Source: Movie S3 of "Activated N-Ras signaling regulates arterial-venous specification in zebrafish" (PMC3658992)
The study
The authors use Cre/loxP transgenic zebrafish to express a constitutively active human N-Ras (G12D, hNRASD12) in lmo2-positive cells, meaning hemangioblasts and the primitive blood and endothelial cells derived from them, and study blood and vessel development.

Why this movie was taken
It is part of the examination of the circulatory system. It shows the trunk of one living β-actin:LDL-hNRASD12;lmo2:Cre double transgenic embryo (the hNRASD12-expressing genotype) at 28 hours post fertilization. Companion movies show the head of this genotype, and the trunk and head of control embryos without Cre. Single grey panel, apparently transmitted light; no fluorescent marker is shown and no structures are labelled. Frame interval, total duration and scale are not stated.

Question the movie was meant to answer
What is the state of the blood circulation in the trunk of this embryo, and where are the blood cells and how, if at all, do they move?

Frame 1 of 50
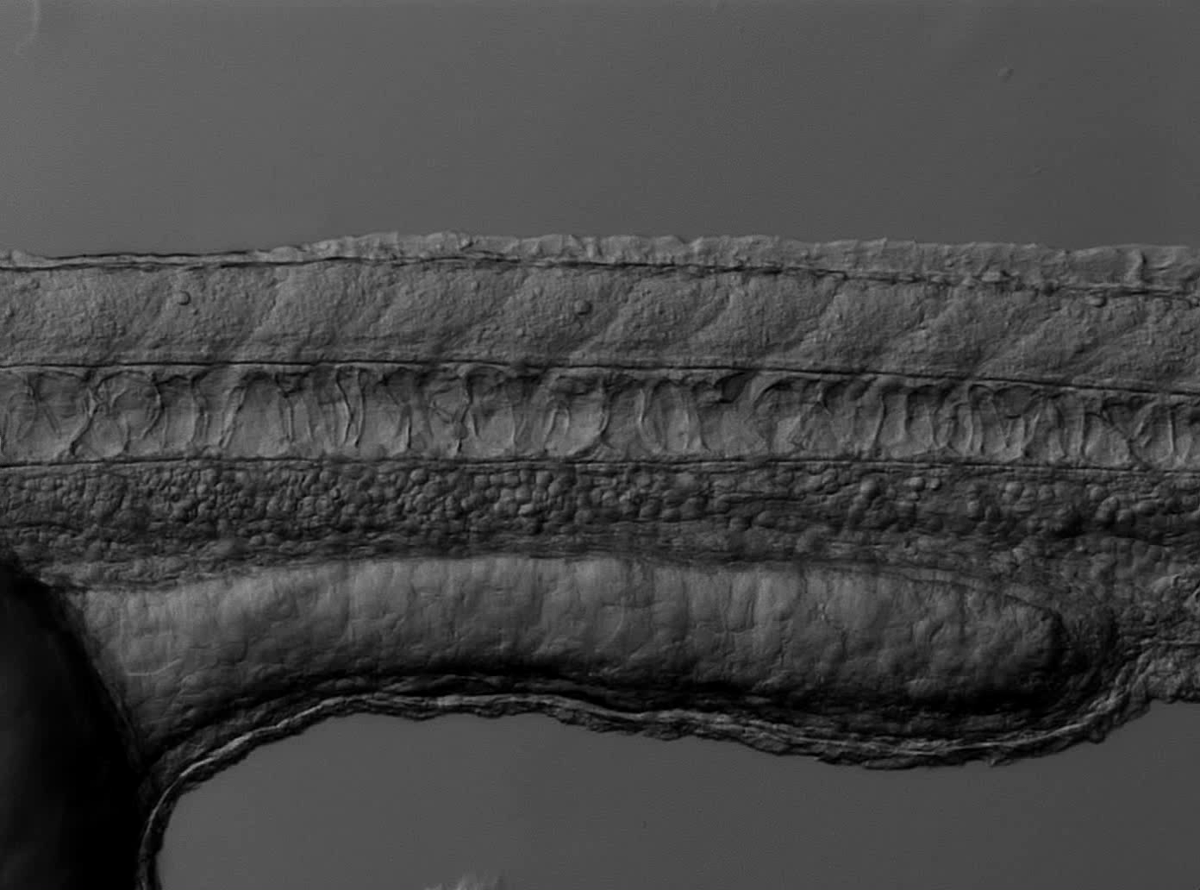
The trunk of this 28-hour embryo holds a thick column of round, tightly packed cells just where its main axial vessels should run, between the notochord, with its large vacuolated cells, and the yolk extension. Their size, shape and position suggest they are primitive blood cells, mostly erythroid, although no marker confirms this. The column is densest toward the yolk ball and loosens toward the end of the yolk extension. I cannot trace two clear lumens for aorta and vein.

In normal zebrafish, primitive red cells form in the intermediate cell mass at this site. They move into the vessels and begin to circulate at about 25 hours, when the heartbeat begins (PMC10415360), running tailward in the dorsal aorta and returning headward in the cardinal vein. Here, Cre made in lmo2-positive cells switches on N-Ras G12D, which stays GTP-bound and keeps growth and survival signalling on in both blood and endothelial lineages. The movie asks whether that disturbs flow.

The crowding suggests that blood cells have been retained, perhaps because the vessels are malformed or poorly connected, the heart drives too little flow, or too many cells were made. The cells' crisp outlines fit slow or absent movement, but one frame cannot establish stasis. The notochord and the somite muscle above it, with its oblique segment boundaries, look intact, so general tissue collapse is unlikely.

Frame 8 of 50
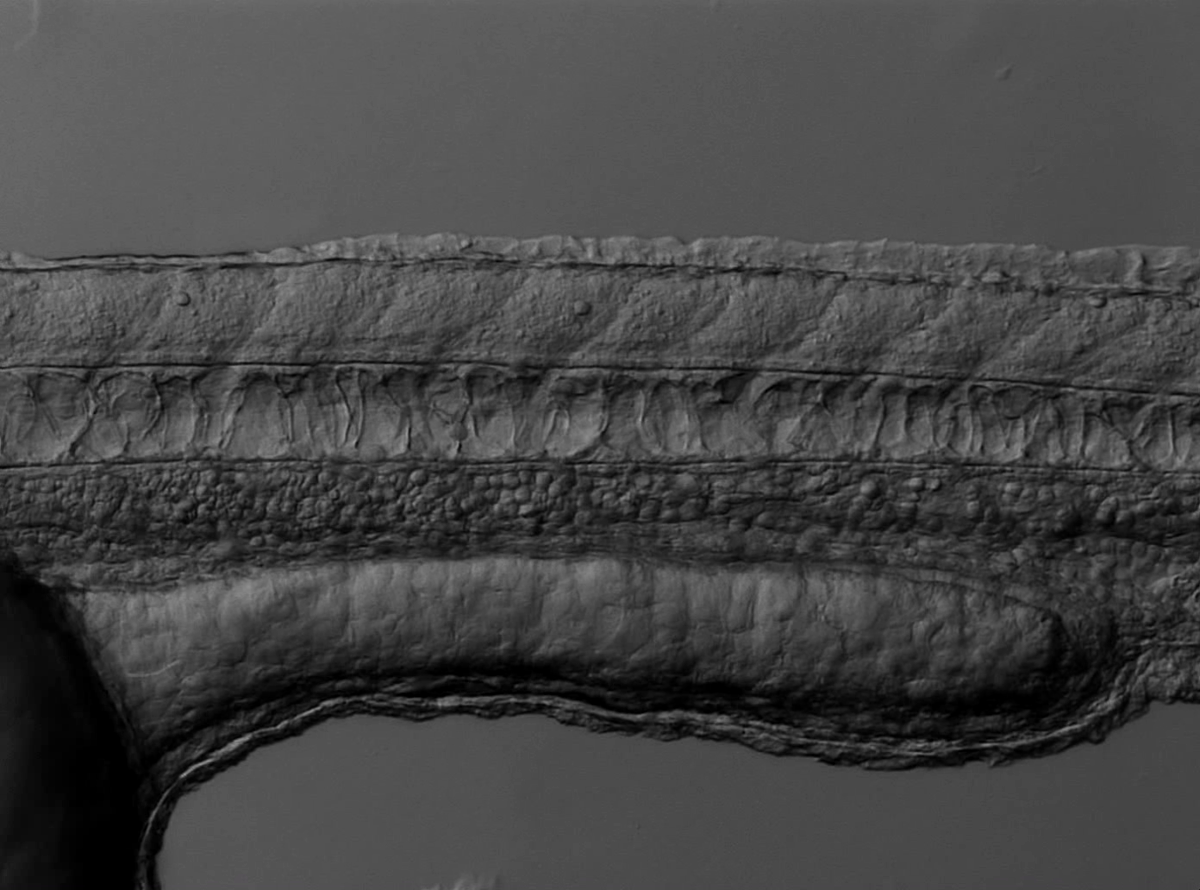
The blood cells stay where they are: over these frames the axial column shows no net flow. Individual round cells beneath the notochord keep the same positions and neighbours, and I see no file of cells running tailward in an aortic path or headward in a venous one. This strengthens the earlier suspicion of stasis. Flowing cells would be replaced or smeared from frame to frame, and a packed column is unlikely to reproduce the same arrangement by chance, even with an unknown frame interval.

The more loosely spaced cells near the end of the yolk extension also hold their places, so tight packing alone probably does not explain the arrest. Heartbeat pressure may not be reaching this segment, perhaps because lumens are closed or unconnected, or because the heart, out of view, pumps weakly. These frames cannot separate those causes. They also cannot exclude cell-free plasma flow or cell rocking smaller than a cell diameter.

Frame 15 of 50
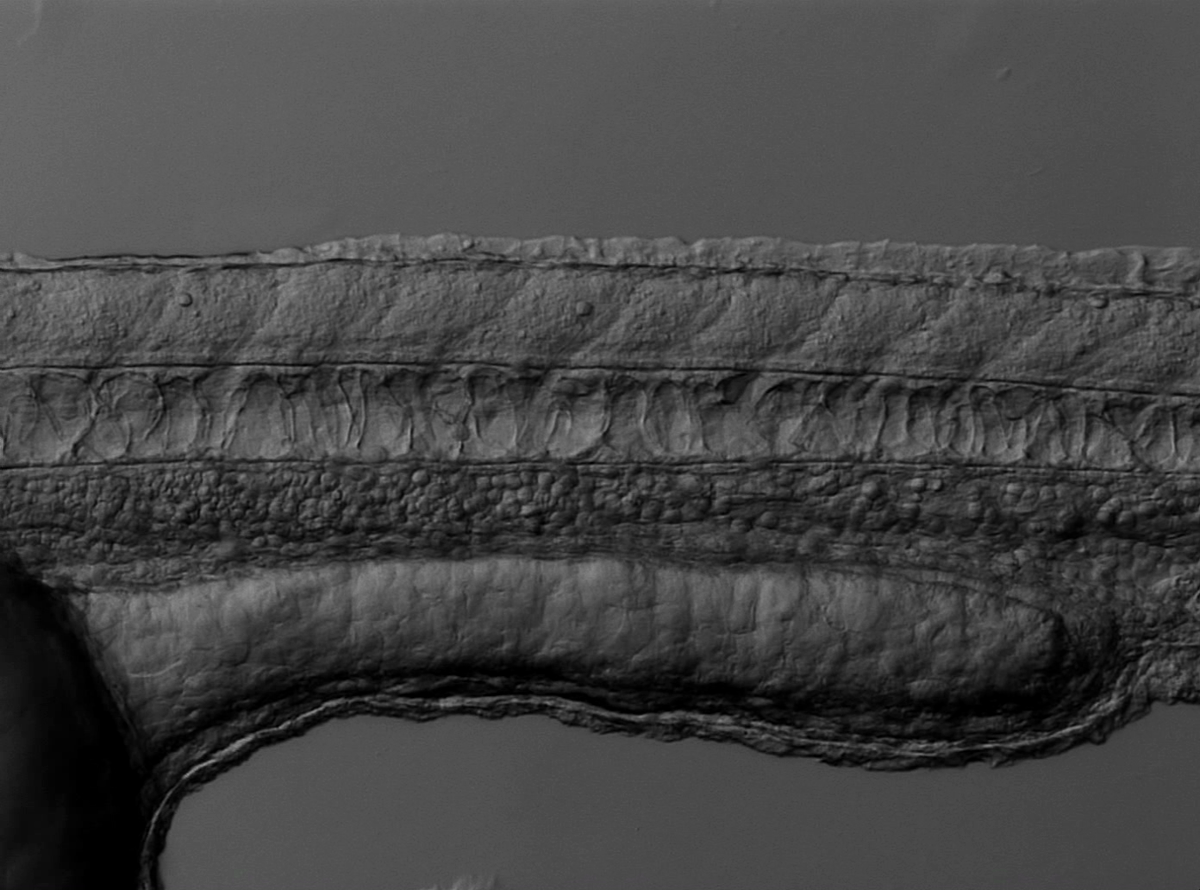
The blood cells remain at a standstill, with no sign that circulation is starting in this segment. Round cells in the dense column beneath the notochord keep the same neighbours through each successive frame, and so do the looser cells toward the end of the yolk extension. No stream of cells enters, leaves or overtakes another. Most of the displacement is shared by the notochord, somites and other trunk tissue, so it is the whole embryo shifting. What remains is slight, uneven slipping and reshaping of individual cells, by no more than about a tenth of a cell diameter over this interval, which adds up to no flow along the body.

The cells also show no visible to-and-fro rocking in time with a heartbeat. A heart pushing against a blocked but pressurised vessel would probably nudge the looser cells back and forth. Their stillness could mean that little pulse pressure reaches them, or that they are held by neighbours or lie outside an open lumen. Trunk images alone cannot tell a weak heart from a failed vascular connection, and with the frame interval unknown, very brief pulses could be missed.

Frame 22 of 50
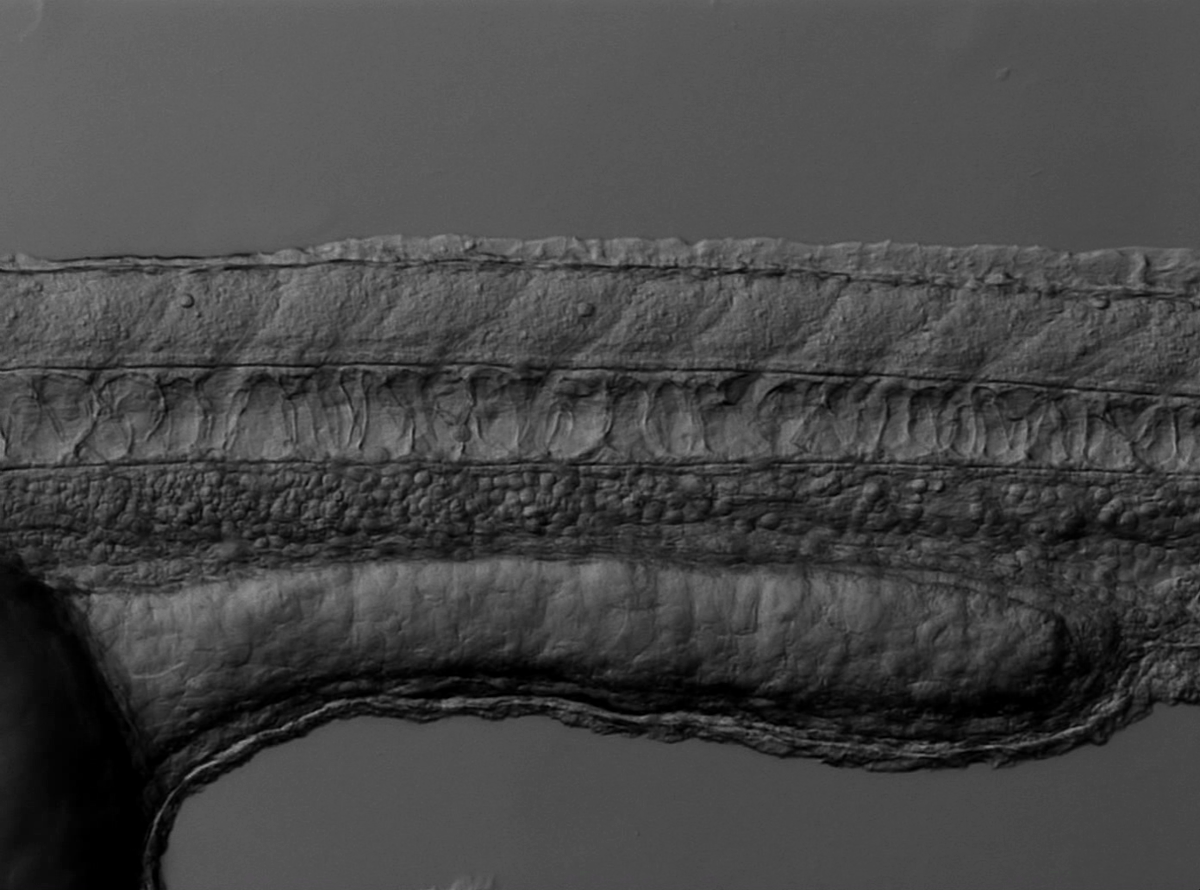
The blood cells are still not circulating. The round cells of the packed column keep their places and neighbours beneath the notochord, and the scattered cells above the end of the yolk extension do too. Toward the yolk ball the cells and the yolk extension below them creep together very slightly tailward relative to the notochord. Because the yolk takes part, this is probably a small tilt or shift of the tissue and not blood flow. Single cells also slip and change outline a little against each other, by a small fraction of a cell diameter. No cells are seen breaking away from the column's edges, although release over minutes or hours would go unseen if the movie is short.

The static cells still have smooth, distinct outlines, with no obvious swelling or fragmentation, so widespread blood cell death is not apparent. Retention of intact cells therefore remains the better reading, but whether the cause is failed vessel connection, weak pumping or excess cells is still open.

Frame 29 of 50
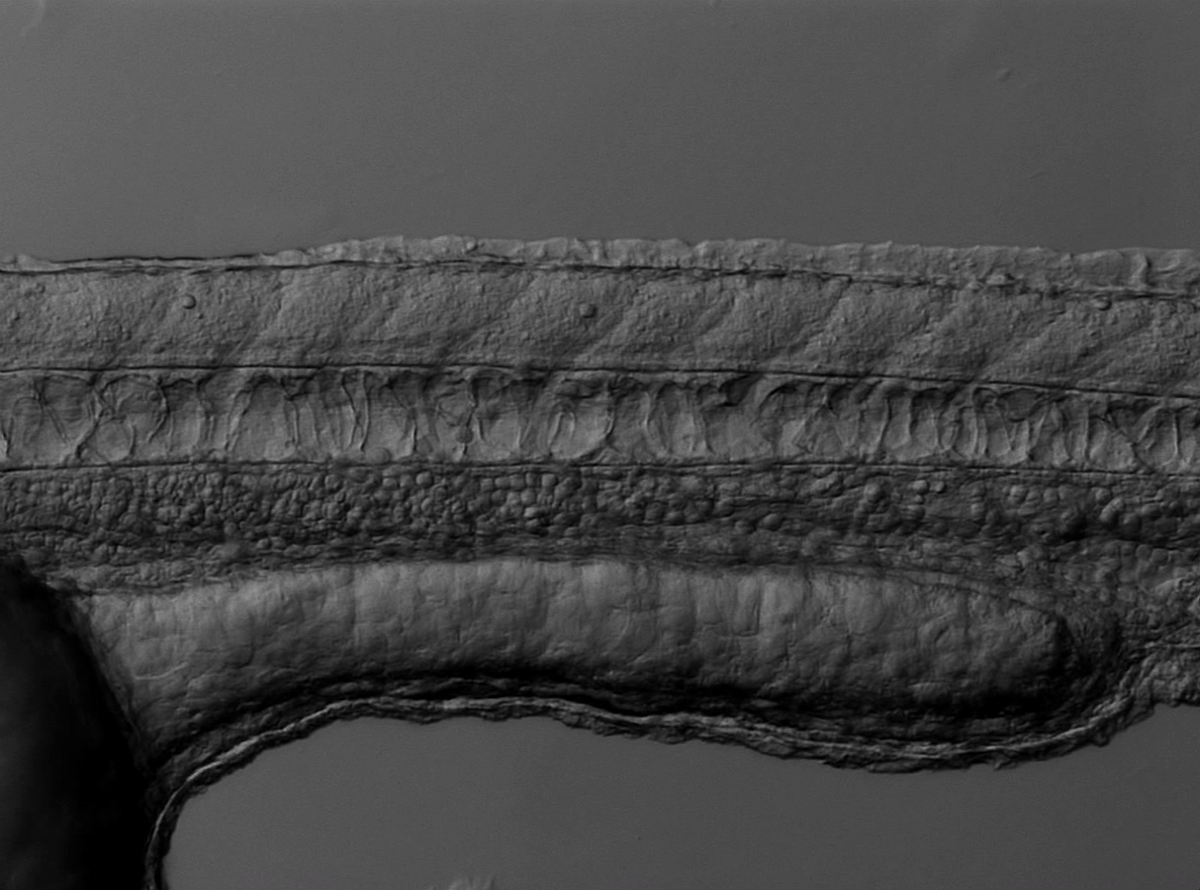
The blood cells did not visibly change state: circulation in this trunk segment is still absent more than halfway through the movie. The packed cells beneath the notochord and the looser ones toward the end of the yolk extension keep their neighbours from frame to frame. Beyond a drift shared with notochord and somites, neighbouring cells make only tiny, independent shifts, some tailward and some headward, with no common direction along the column. With no surge or reversal in any frame, sustained arrest is more likely than intermittent flow, although brief pulses between frames remain possible.

Toward the end of the yolk extension, fine lengthwise contours run just under the notochord beside the looser cells. They could be endothelial walls, so some vessel tissue may have formed here, but the hypochord also lies directly beneath the notochord, and without an endothelial marker this is a guess. No cell travels along them. The arrest therefore need not mean that endothelium is missing; a closed or unconnected lumen, or a weak heart, would fit equally well.

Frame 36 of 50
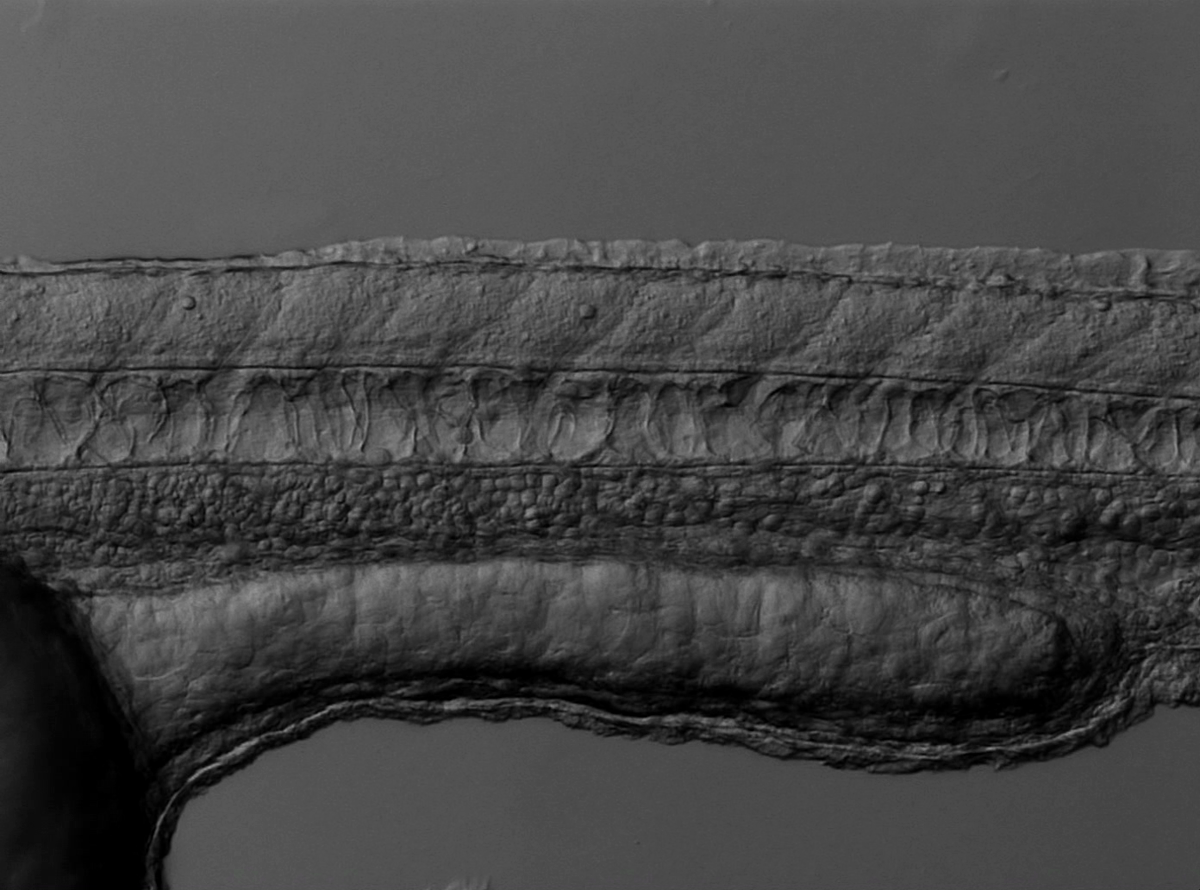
The blood cells did not visibly change state: they remain lodged in the axial column, with no circulation through this trunk segment. Clusters of round cells just beneath the notochord keep the same arrangement throughout, as do the looser cells toward the end of the yolk extension. The layered, elongated tissue between the column and the yolk extension carries no moving cells either, so I see no alternative route bypassing the packed region.

A general developmental delay could also leave primitive blood cells in the intermediate cell mass, since in normal embryos circulation begins only a few hours before this age. The well-vacuolated notochord, the segmented somites and the long yolk extension argue against a gross delay. A more specific blood, vessel or heart defect is therefore more likely, probably linked to N-Ras G12D in the lmo2 lineage, but this movie alone cannot show that link without the control trunk.

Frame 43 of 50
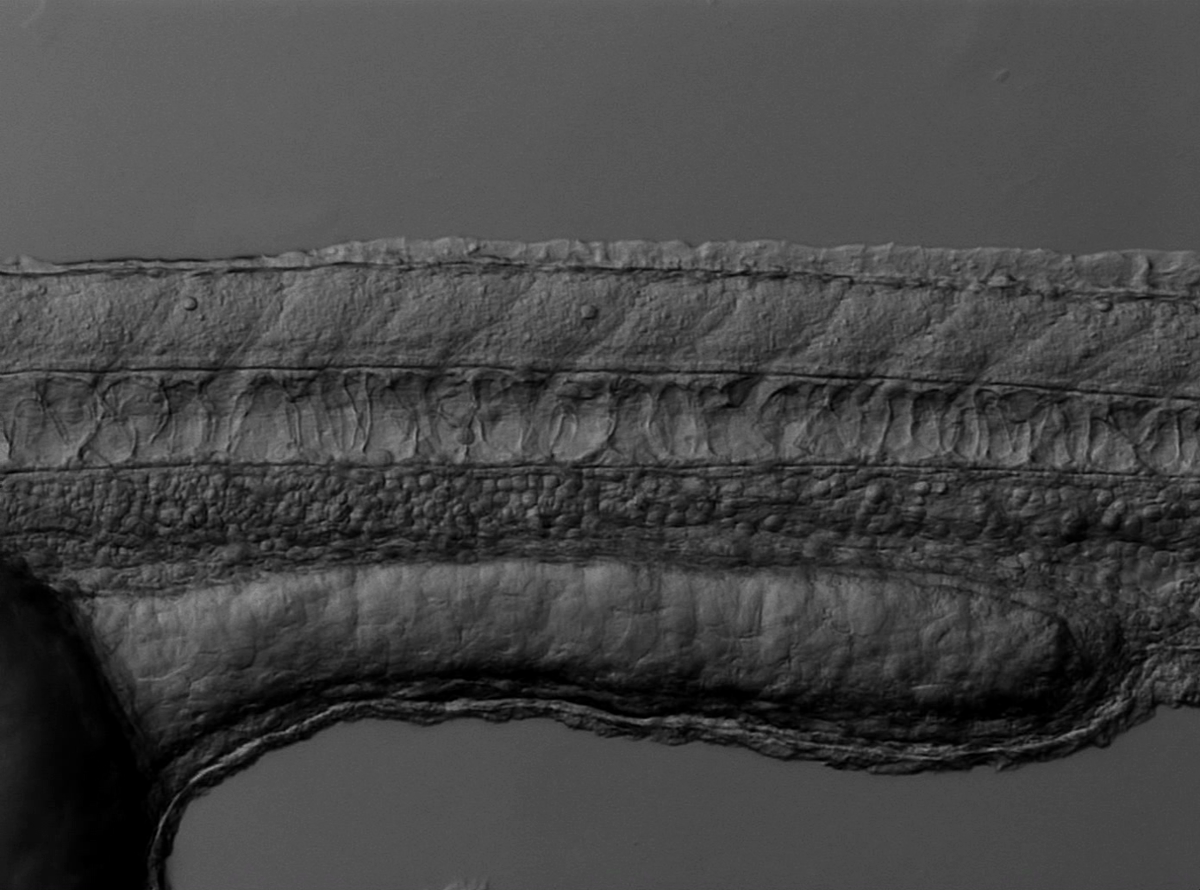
The blood cells still do not circulate: the packed column beneath the notochord makes no net advance toward tail or head, and the looser cells above the end of the yolk extension, where individuals are easiest to follow, keep their places and neighbours. In the densest part, toward the yolk ball, cell outlines change gradually and single cells slip slightly against one another, by less than a tenth of a cell diameter in this interval, but none moves to a new position. This slow change has no heartbeat-like rhythm. Passive settling, active shape change by the cells and a slow shift of focus could all produce it.

What the movie supports is an absence of bulk blood-cell flow at this moment, with cells retained near their probable site of origin. The movie's duration is unknown, and if it lasts only seconds, as circulation movies often do, slow release over minutes or hours would go unseen. Whether the cells would enter circulation later remains open.

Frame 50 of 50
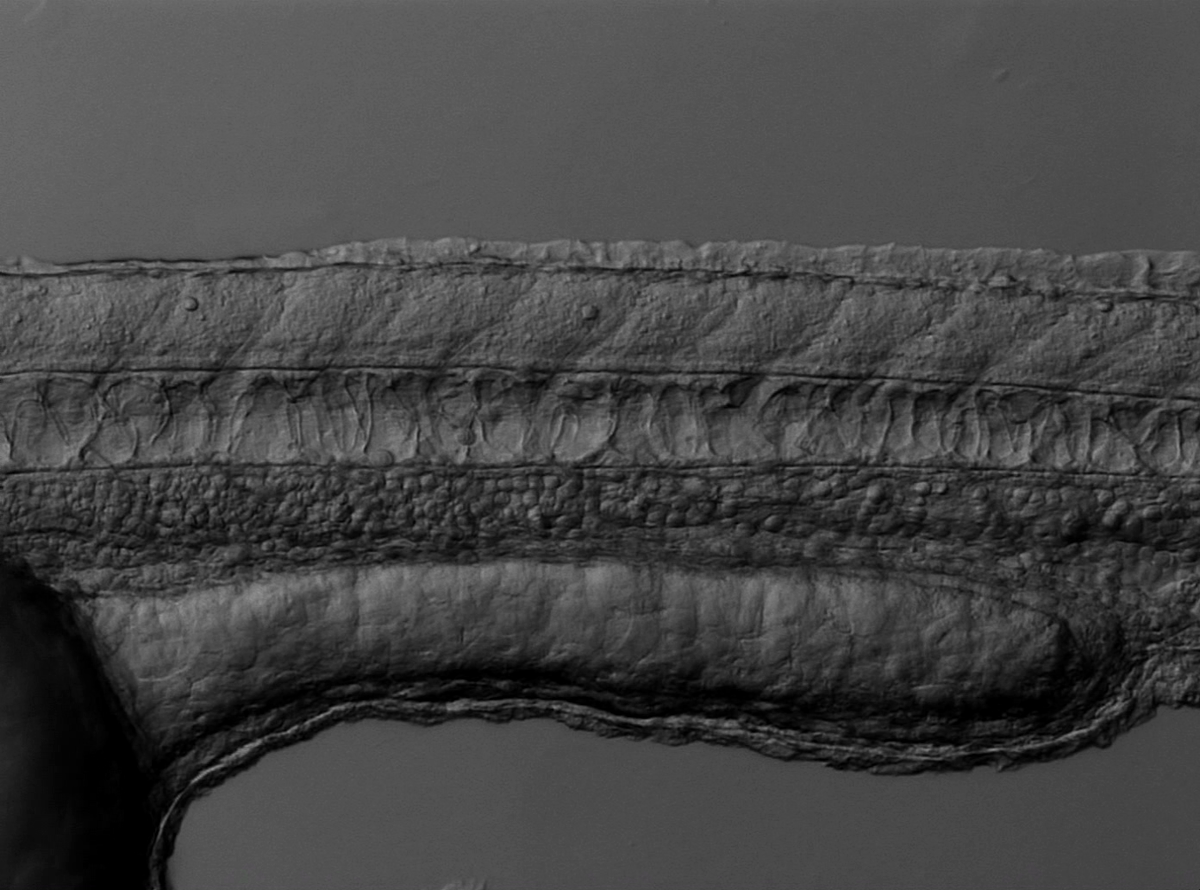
The blood cells end the movie as they began it, packed in the axial column beneath the notochord and not circulating. In the dense part toward the yolk ball, the round cells keep the same neighbours through this last interval, as do the looser cells toward the end of the yolk extension. The little slipping between single cells over the whole movie amounts to no more than about a third of a cell diameter.

The movie therefore supports retention of primitive blood cells at the probable intermediate cell mass, without visible bulk flow. In the companion control trunk of the same age, cells stream through two separate axial vessels. In the companion head movie of this genotype, the heart contracts rhythmically, about once every seven frames, while blood cells lie packed and nearly still over the yolk beside it. A wholly silent heart is therefore unlikely to be the general cause, though that beat may still be too weak, and the heart of this view is out of sight. N-Ras G12D acting in the endothelial lineage could have prevented aorta and vein from forming an open, connected loop, but this is a guess; excess or adhesive blood cells would look similar here. A vessel marker and dye injected into the circulation would help separate these causes.

